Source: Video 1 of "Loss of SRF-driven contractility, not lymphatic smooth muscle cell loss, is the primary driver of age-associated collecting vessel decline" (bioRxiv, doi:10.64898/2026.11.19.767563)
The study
The authors examine collecting lymphatic vessels in mouse ear skin, and the smooth muscle cells around them, in ageing and after deletion of the transcription factor gene Srf. Here Srf is deleted in mural cells (Pdgfrb-CreERT2; Srf-floxed, tamoxifen at postnatal days 1 to 3).

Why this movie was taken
It is the live imaging of vessel behaviour. FITC-dextran (500 kDa) was injected under the skin at the ear tip of anaesthetised mice; lymphatics take it up, so the signal marks the vessel lumen. The smooth muscle cells are not labelled. Multiphoton imaging. Left panel: control (Ctrl). Right panel: knockout (Srf-KO). Signal is shown in false colour, apparently dark purple for low and yellow to white for high. The printed clock (min:sec) runs from 00:00 to 05:00; the methods give 0.84 s per image. Scale bar 100 µm. Mouse age at imaging and the exact control genotype are not stated for this movie.

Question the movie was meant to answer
Does the diameter of collecting vessels change over time, in what pattern, and how do control and knockout compare?

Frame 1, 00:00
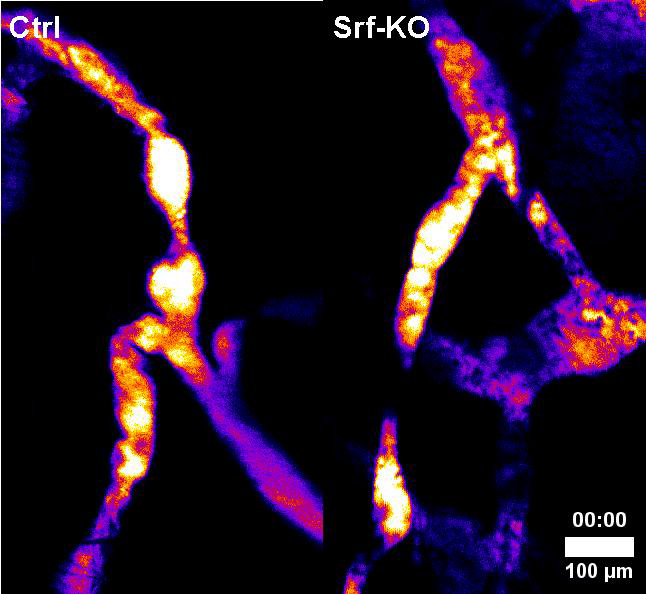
Collecting lymphatic vessels move lymph by squeezing it along. In other work, each is a chain of chambers (lymphangions) separated by one-way valves. Stretch and pacemaker activity trigger calcium entry into the smooth muscle cells around the endothelial tube, actomyosin shortens, the chamber narrows, and the valves direct the expelled lymph forward. SRF drives many contractile genes in vascular smooth muscle, and losing it in mural cells abolishes vascular tone in the retina [PMC9348820], so deleting it here tests whether the lymphatic can still pump. The muscle is unseen, and its action must be read from the width of the dextran-filled lumen.

At the start, both vessels have taken up dextran. The control lumen alternates between swollen chambers about 70 to 85 µm wide and a neck of roughly 20 µm; the heart-shaped bulge above the branch point is probably a valve sinus. The neck could be a valve site or a contracted segment, which one frame cannot separate. The knockout lumen also has well-filled stretches, but tracer is missing between two tapering ends, from constriction, emptying or the vessel leaving the focal plane. Its fainter, wide, branching channels may be pre-collectors or capillaries, which normally have little or no muscle. Brightness reflects tracer load and depth as well as filling, so it does not rank contractility.

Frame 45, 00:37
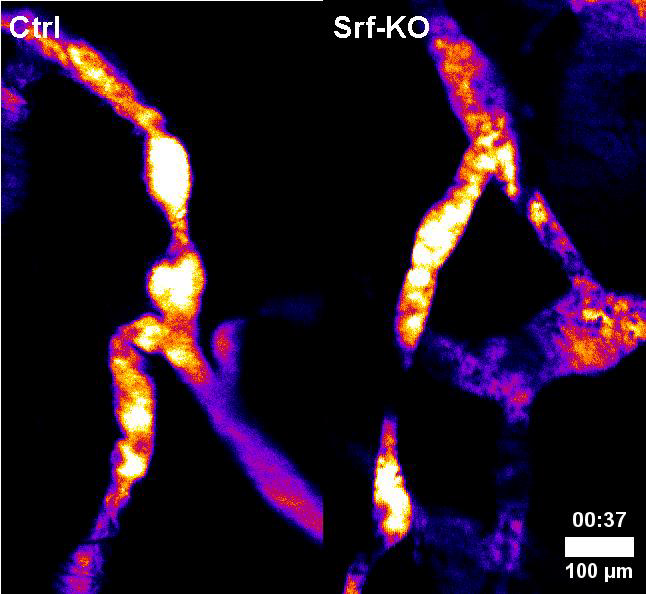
Neither vessel makes a pumping stroke in these 37 seconds. The control chambers stay swollen at about 70 and 84 µm, if anything still filling by a micrometre or so, and the neck between them stays narrow, so this stretch is probably a filled, relaxed pause between contractions. In other work, lymphatic muscle cells depolarise slowly between beats, and the rate of that depolarisation sets the frequency [PMC12425481], so quiet muscle does not mean absent pacemaking; anaesthesia may also be slowing it.

The persistence of the control neck argues against a brief phasic squeeze as the reason it is narrow and favours a valve site or sustained tone. The knockout gap also persists between the same tapering ends, making a passing contraction less likely there. In both vessels the patches of concentrated tracer hold their places, suggesting little net lymph transport, unless they mark fixed lumen shape or retained dextran. With the control also still, the knockout's stillness cannot yet be blamed on SRF loss.

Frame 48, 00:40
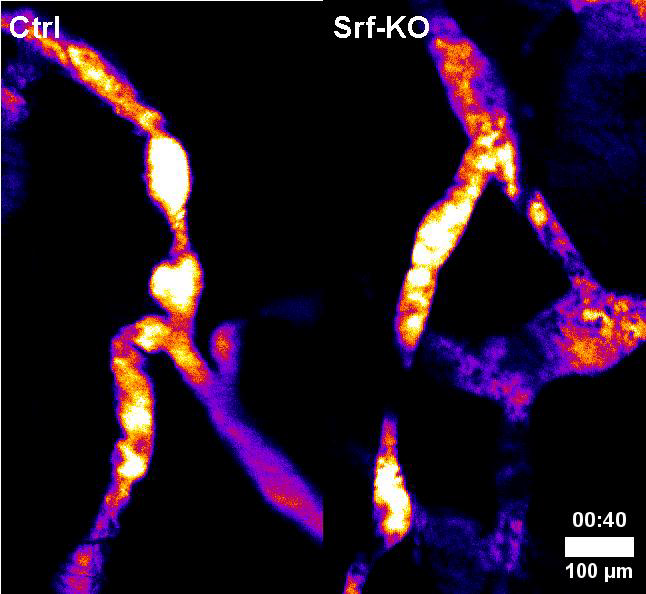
The control vessel begins a contraction. Over about 3 seconds, the trunk between the heart-shaped bulge and the branch point narrows by nearly a quarter, from about 56 to 43 µm, the first part of the diagonal branch slims by about 15% and the bulge by about a tenth. The squeeze is not confined there: the neck tightens by 2 to 3 µm, the chamber above it by about 2 µm, and the descending branch draws in by several per cent at almost the same moment. Opposite walls approach each other in each place, so this is narrowing and not tissue drift.

A near-simultaneous squeeze over several hundred micrometres fits electrically coupled smooth muscle. In other work, an action potential opens L-type calcium channels, and gap junctions carry it along the wall at 8 to 10 mm/s, across valves too [PMC7600536], which would cross this field within one frame. The depth differs greatly from place to place, so muscle coverage, load or wall stiffness probably differ. Relaxation must follow to confirm a phasic stroke.

The knockout lumen keeps its outline, but 3 seconds could simply fall between its beats.

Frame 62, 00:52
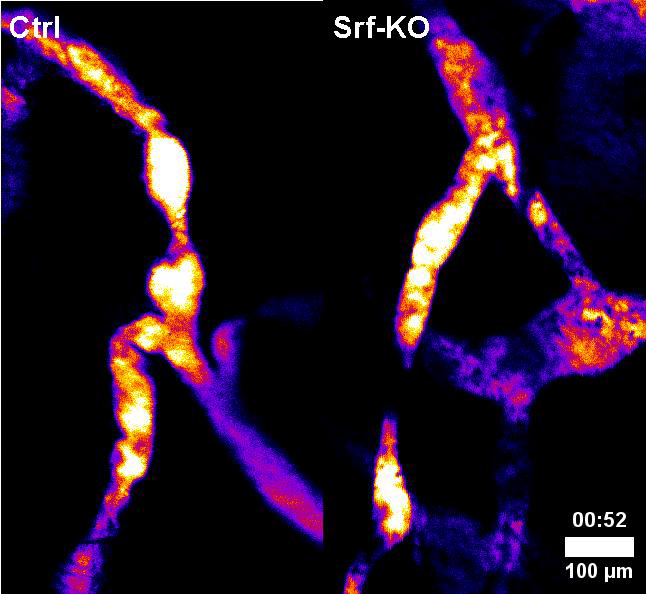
The control vessel reaches its tightest point at about 00:41, then relaxes and refills, completing one phasic stroke. Narrowing took about 3 seconds; the trunk regains half of the lost width about 3 seconds after the peak and most of it by 00:49, while the bulge, diagonal branch and descending branch round out with it. That asymmetry fits smooth muscle: in other work, calcium is cleared and myosin dephosphorylated more slowly than contraction is triggered, and the slack chamber must then refill.

The collector beyond the upper chamber also squeezes, tightest at about 00:42, a second or more after the trunk, and the neck then briefly holds more tracer. Tracer-rich lymph was probably pushed into the neck from that side, although a small shift in depth could look similar. The neck itself tightened with the stroke and re-widens slowly, so it is not a rigid ring; a valve site with some active muscle, or one pulled on by its neighbours, would fit.

The knockout lumen still shows no stroke, and its gap persists, but 52 seconds holding a single control beat is too short to call it non-pumping.

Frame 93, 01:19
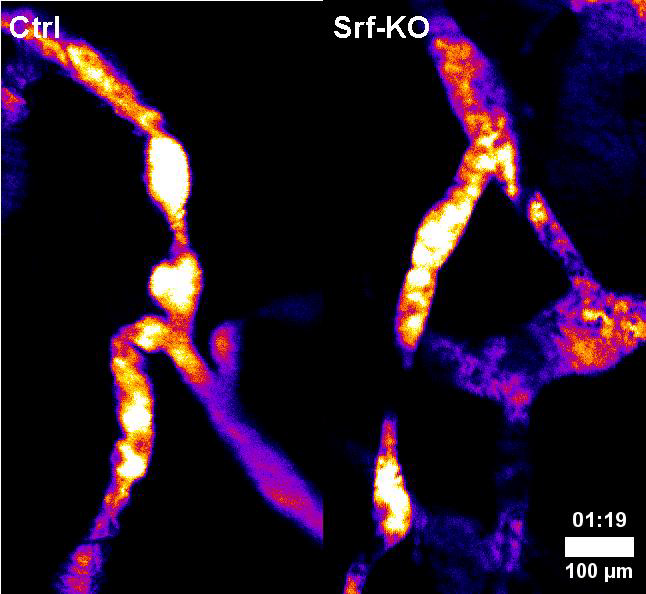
The control vessel beats twice in this interval. A weaker second stroke starts at about 00:54, narrows the trunk by about 12% at 00:57 and is mostly over by 01:00; the descending branch takes part about as fully as before, while the upper chamber hardly responds. The trunk then rests until about 01:16 and contracts again, and by 01:19 this third stroke is at its peak: the trunk has lost a fifth of its width, the diagonal branch about 15%, the descending branch about 9% and the upper chamber nearly 3 µm. The neck narrows from about 24 to 20 µm.

The three peaks are about 15 and 22 seconds apart, roughly 3 per minute. Repetition at one site suggests a local pacemaker. In other work, lymphatic muscle depolarises slowly between beats, with a calcium-activated chloride channel involved, and pressure quickens it [PMC12425481]. The second beat came soonest and was the shallowest, with the trunk not quite back at its opening width, so incomplete refilling or incomplete recovery of the muscle may have limited it.

The knockout lumen keeps its outline and gap through both beats. That strengthens the contrast, but a slower rhythm is still possible.

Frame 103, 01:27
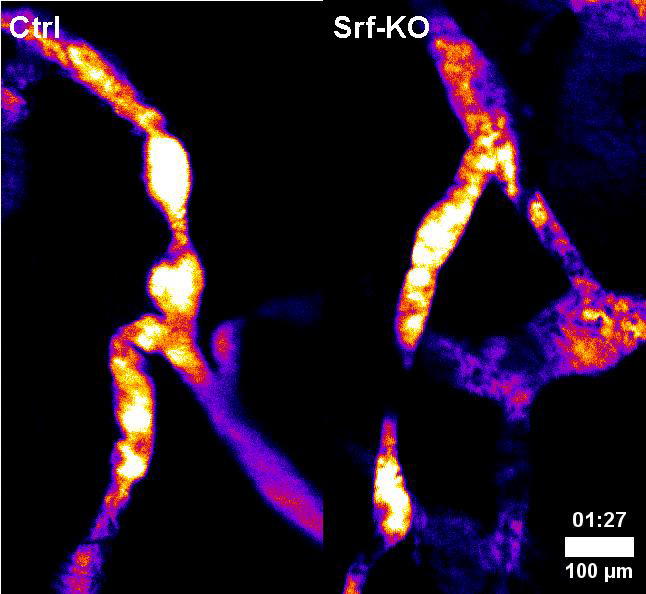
The control vessel relaxes from its third stroke. The trunk below the heart-shaped bulge regains half of its lost width by about 01:22 and most of it by 01:26. The bulge, the start of the diagonal branch, the descending branch and the upper chamber all fill out with it; the neck also re-widens, but more slowly and only partly by 01:27.

This repeats the earlier quick squeeze and slower recovery, which supports a rhythmic, self-resetting contraction rather than a passing disturbance. If the lumen is roughly round, losing a fifth of its width removes about a third of its cross-section, so the stroke probably displaces real volume from the trunk. The slow return of the neck could mean that its muscle relaxes late, or that it reopens only as pressure rebuilds. The fixed tracer patches still do not show which way lymph goes, or whether the valves hold.

The knockout lumen and its gap have not changed through this third control beat. That fits weak or absent phasic contraction, but a long pause or a poorly loaded vessel could look the same.

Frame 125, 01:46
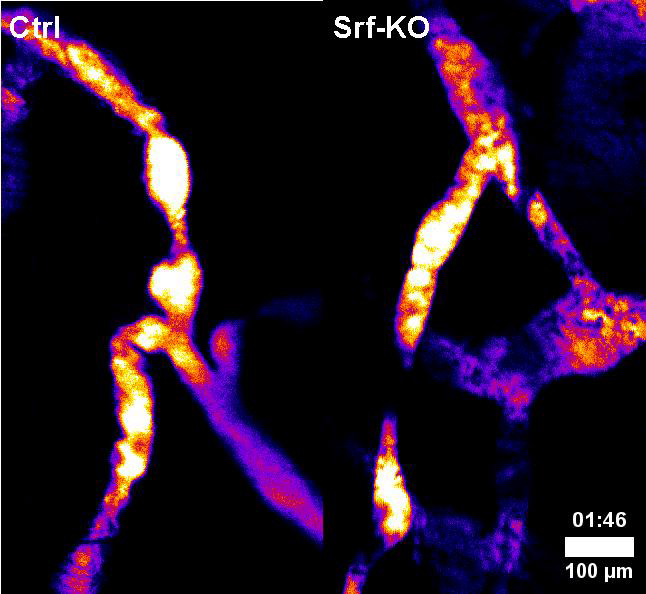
The control vessel rests and refills until about 01:43, then enters a fourth stroke, which is at its peak by 01:46. The trunk below the heart-shaped bulge narrows by about 17%, the bulge and descending branch by about 7%, and the diagonal branch by about 9%. The neck tightens by several micrometres and the upper chamber by about 2 µm, so the neighbours beyond the neck again join weakly.

This beat follows the third by about 27 seconds, after gaps of 15 and 22 seconds, so the rhythm is irregular, averaging nearly 3 per minute. The trunk crept wider by only a micrometre or two during the pause, while the neck went on re-widening almost to the end. Filling was therefore slow and nearly finished when the muscle fired. That fits a membrane pacemaker drifting to threshold with some help from pressure, which the lumen width alone cannot measure.

The knockout lumen and its gap stay unchanged through a fourth control beat, so a merely slower rhythm becomes somewhat less likely, though not excluded.

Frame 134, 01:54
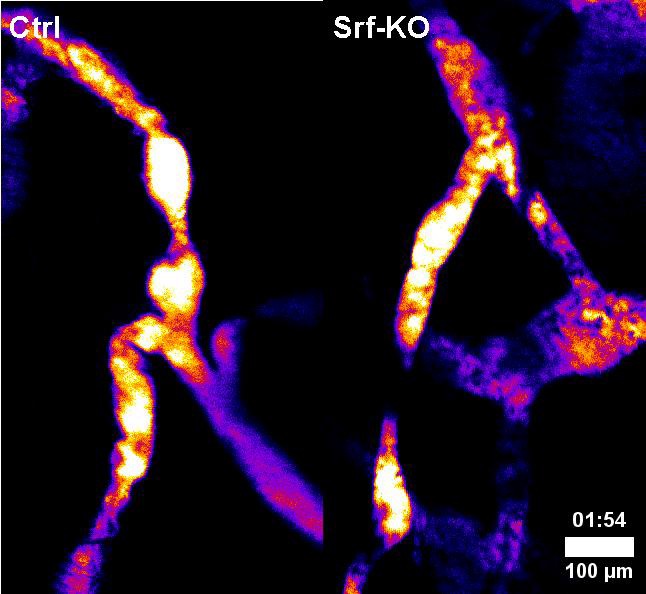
The control vessel relaxes from its fourth contraction. The trunk below the heart-shaped bulge has regained half its lost width by about 01:49 and most of it by 01:52, and the bulge, descending branch and first part of the diagonal branch round out with it. This slow return probably reflects cross-bridges detaching as calcium falls, while lymph pressure re-expands the slackened wall.

Beyond its side-branch junction, the diagonal branch does something different: it and the small side branch brighten while the trunk is tight and fade as the trunk refills, with no clear change in width. A contraction of their own muscle should narrow them, so opposite-phase contraction is unlikely. Either the shortening trunk tugs these deeper channels toward the focal plane, which a very small sideways shift in step with the beat supports, or tracer is pushed into them and drains back.

The knockout lumen keeps its calibre and gap through this fourth cycle. Four control beats without one matching stroke point increasingly to weak or absent phasic pumping in this vessel, although one vessel per genotype cannot tie that to SRF loss.

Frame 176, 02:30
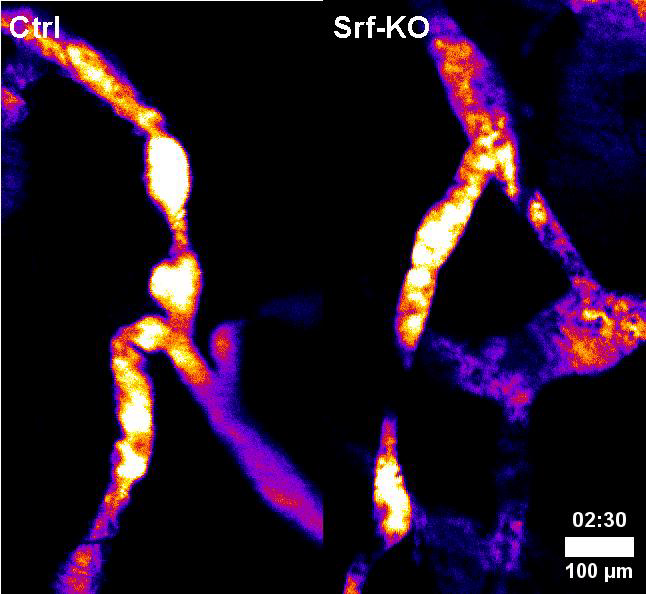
The control vessel beats twice in this interval, and the two beats differ in where they happen. At about 02:05 the descending branch narrows by about 9%, as deeply as in any beat so far, while the trunk below the heart-shaped bulge follows about 2 seconds later with a dip of only about 4%. Then from 02:27 the trunk contracts fully, losing about 22% of its width by 02:30, with the bulge down by about a tenth, the descending branch by about 8%, the neck by several micrometres and the upper chamber by about 2 µm.

The 02:05 beat shows that trunk and descending branch do not always fire as one unit. It probably started in the descending branch and spread poorly past the branch point. In other work, well-coupled collectors usually follow one dominant pacemaker, and several competing sites appear when gap-junction coupling is lost [PMC7600536]; a branch point, or a trunk not yet ready to fire, could weaken spread here.

Peak spacing is now about 20 and then 24 seconds. The knockout lumen still shows no phasic narrowing. Its gap has now persisted for 150 seconds: if muscle holds it shut, tone could survive without pumping, but an empty or out-of-focus segment remains possible.

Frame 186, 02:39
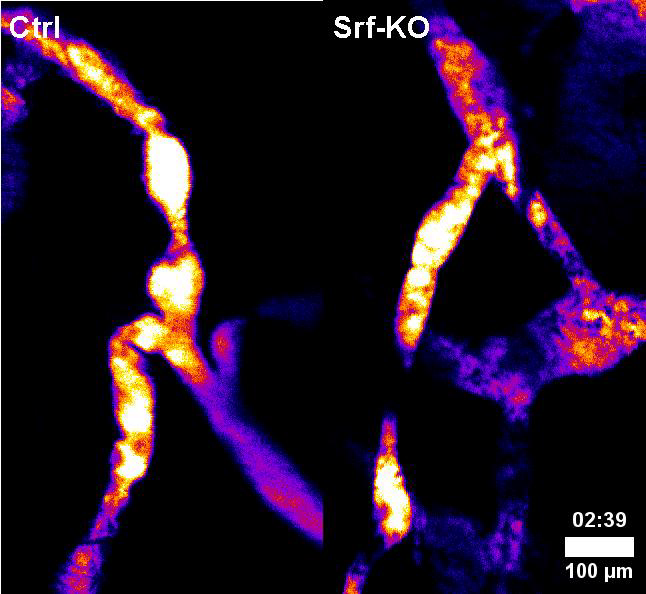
The control vessel relaxes from the contraction that peaked at 02:30, its sixth if the partial beat at 02:05 is counted. The trunk below the heart-shaped bulge starts to widen by 02:32 to 02:33, recovers half its lost width by about 02:34 and most of it by 02:37; the bulge, the start of the diagonal branch, the descending branch and the upper chamber fill out with it. The neck re-widens more slowly. Muscle probably re-lengthens across all these segments as calcium falls and lymph pressure pushes the wall outward.

Beyond the side-branch junction, the dim diagonal branch and the side branch again fade as the trunk refills, having brightened during the squeeze. They do so without narrowing, so this is still better explained by passive displacement, or by tracer pushed in and drained, than by a later contraction of their own.

The knockout lumen and its gap remain unchanged through this cycle, further favouring weak or absent phasic pumping.

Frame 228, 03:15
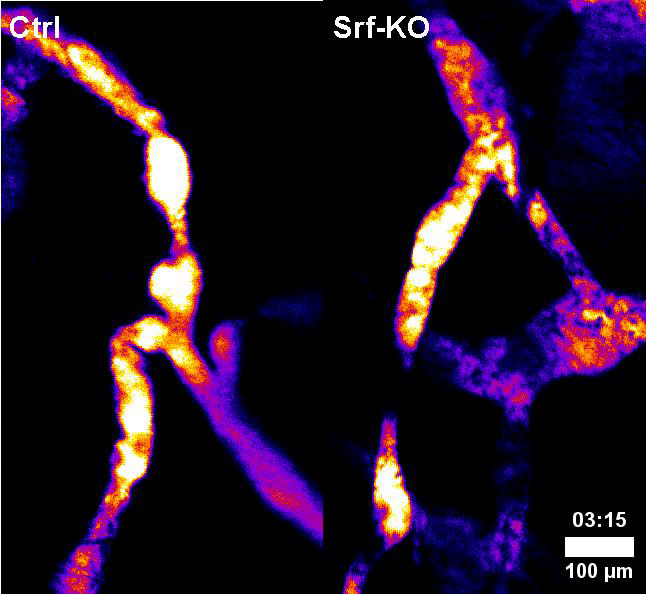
The control vessel completes one full stroke and starts another. From about 02:57 the trunk below the heart-shaped bulge narrows by about 22%, tightest at 03:00, and has mostly recovered by 03:07. From about 03:12 it contracts again, and by 03:15 it has lost about 17%, with the bulge, diagonal branch, descending branch and neck narrowing and the upper chamber drawing in by about 3 µm.

During the 03:00 stroke the collector beyond the upper chamber squeezes too, about 2 seconds after the trunk, for the first time since the opening beat, and the neck again abruptly gains tracer. The pairing of these two changes in both beats strengthens the idea that this upper segment pushes lymph into the neck when it fires. It joins so rarely that it probably has its own slower pacemaker or is only occasionally reached by excitation.

The gaps before these beats are about 29 and 15 seconds. The shorter gap was followed by a somewhat shallower trunk stroke, as after the first beat, which hints that force or filling needs longer to recover.

The knockout lumen and its gap remain unchanged. That again favours weak or absent phasic pumping, without separating failed contractile machinery from failed pacemaking or poor muscle coverage.

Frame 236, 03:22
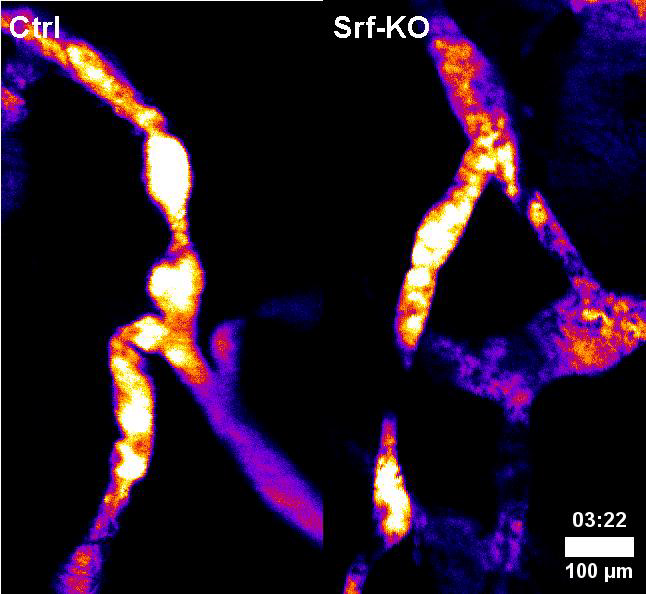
The control vessel relaxes from the stroke that peaked at 03:15, its eighth. The trunk below the heart-shaped bulge stays tight until about 03:16, regains half its lost width by 03:18 to 03:19 and most of it by 03:20, while the bulge and the start of the diagonal branch fill out with it. Recovery took a similar few seconds after the earlier strokes, although the pauses between them varied. Calcium removal and refilling therefore probably run on a steadier schedule than the pacemaker.

The upper chamber widens by about 3 µm and the descending branch by about 5 µm as they relax in step with the trunk. Because both had narrowed with it, this is their own recovery from contraction and not swelling by displaced lymph. The dim diagonal branch beyond its side-branch junction fades again without narrowing.

The knockout lumen and its gap do not change through this cycle, so this vessel still shows no detectable phasic pumping.

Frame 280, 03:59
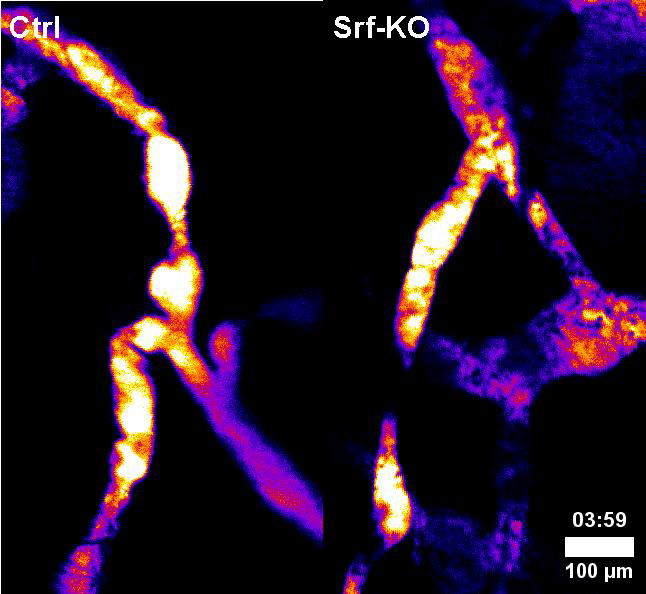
The control vessel fires three times here, and its branches come apart. At about 03:31 the descending branch alone contracts, by about 7%, while the trunk below the heart-shaped bulge barely moves. At 03:44 the reverse happens: the trunk narrows by about 24%, one of its deepest strokes, with the bulge, neck and upper chamber joining, but the descending branch does not contract and its part nearest the branch point bulges by about 2 µm. Trunk lymph was probably pushed into the relaxed branch. From 03:57 the trunk contracts again, down about 15% near 03:59, and the descending branch follows late and weakly.

Trunk and descending branch therefore hold separate excitable regions that usually fire together. In other work, several pacemakers competing without entrainment mark weak gap-junction coupling [PMC7600536]; here a branch point or a still-refractory segment could block spread. The descending branch had fired about 13 seconds before the 03:44 trunk beat, so refractoriness is a reasonable guess. Counting beats in either place, events since 03:00 have come about every 13 to 16 seconds.

The knockout lumen and its gap stay unchanged, so in nearly four minutes no region of it has shown even an isolated local beat.

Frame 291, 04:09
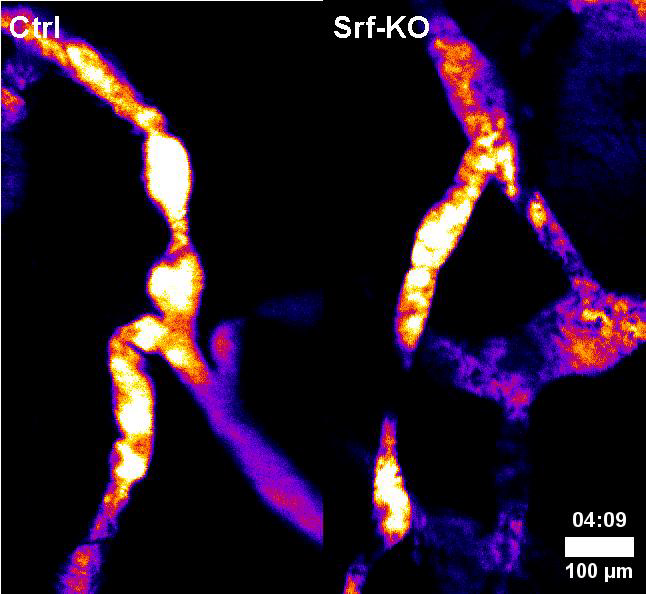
The control vessel relaxes after its tightest point at about 04:00. The trunk below the heart-shaped bulge regains half its lost width by 04:03 and most of it by 04:05. The bulge rounds out and the diagonal branch refills as far as its side-branch junction, while the descending branch recovers from its small, late dip. This repeats the earlier recoveries, so the muscle probably clears calcium and lengthens just as readily after ten trunk beats.

The upper control chamber joins most trunk strokes, but by only 2 to 3 µm, about a twentieth of its width or less. In other work, excitation often crosses valves through coupled muscle, so the timing fits spread across the neck; the shallow response suggests sparse muscle or a stiff, overfilled wall.

The diagonal branch beyond its junction never visibly narrows, which tempers the comparison: a control segment can also be still. The stronger evidence is that no visible knockout segment, in a vessel just as well filled, beats through all these control cycles.

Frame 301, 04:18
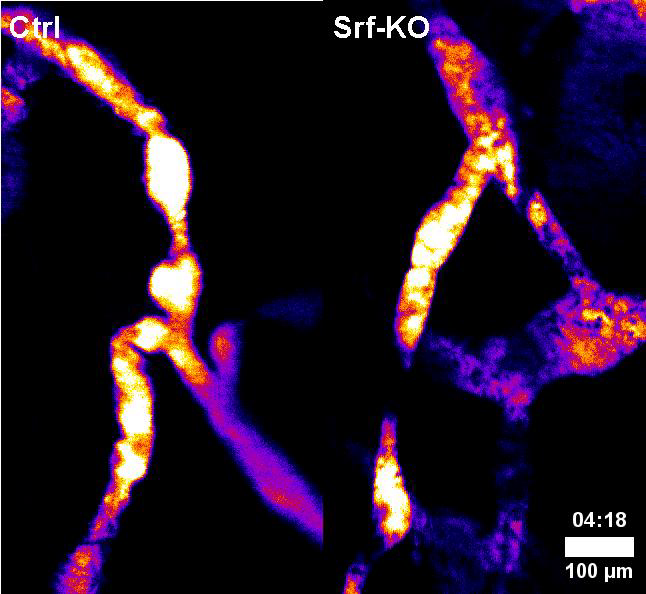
The control vessel rests filled until about 04:14, then contracts again, reaching its tightest at 04:18. The trunk below the heart-shaped bulge loses about a fifth of its width within about 3 seconds, the bulge about 7%, and the diagonal branch about 16% as far as its side-branch junction. The neck narrows by a few micrometres and the upper chamber by about 1 to 2 µm. The descending branch narrows by about 8%, a fraction of a second later, so the two regions are firing together again after coming apart in the previous minute.

This beat follows the last by about 17 seconds, close to the 16 seconds before that. The pacemaker seems to have settled into a faster, steadier rhythm than the 20 to 29 seconds typical earlier. In other work, pressure speeds lymphatic depolarisation [PMC12425481]; rising pressure is a possible cause, but the resting trunk is no wider than before, so stretch is not seen.

The knockout lumen and its gap remain unchanged, again without a detectable stroke.

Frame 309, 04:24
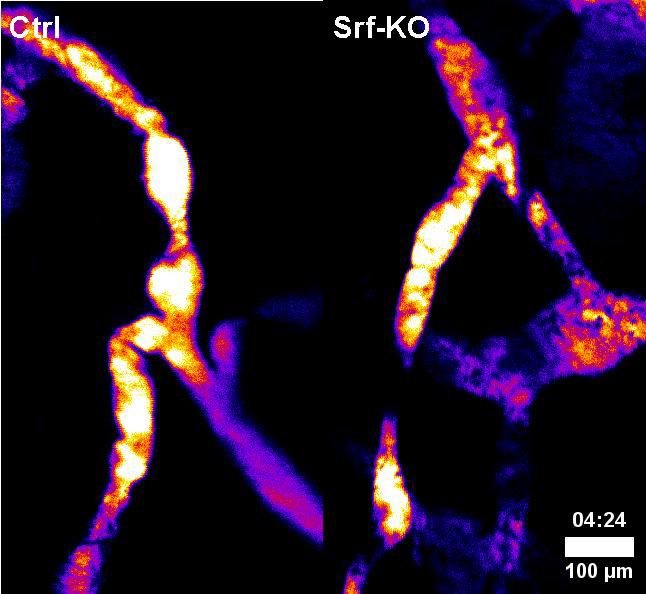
The control vessel relaxes from the stroke that peaked at 04:18. The trunk below the heart-shaped bulge is still tight just after 04:18, has regained half its lost width by about 04:21 and most of it by 04:23. The bulge and the start of the diagonal branch round out with it. Recovery takes the usual few seconds at this faster rhythm, so calcium clearance and refilling still fit comfortably between beats.

The upper chamber and descending branch re-widen by a few micrometres as they relax from their own share of the stroke. Beyond the side-branch junction, the dim diagonal branch and the side branch fade as the trunk fills, having brightened during the squeeze, and do not narrow. That recurring pattern is better explained by passive tugging through the focal plane, or by lymph pushed in and drained back, than by a later contraction; the frames cannot separate the first two.

The knockout lumen and its gap stay unchanged through this cycle, again without detectable phasic pumping.

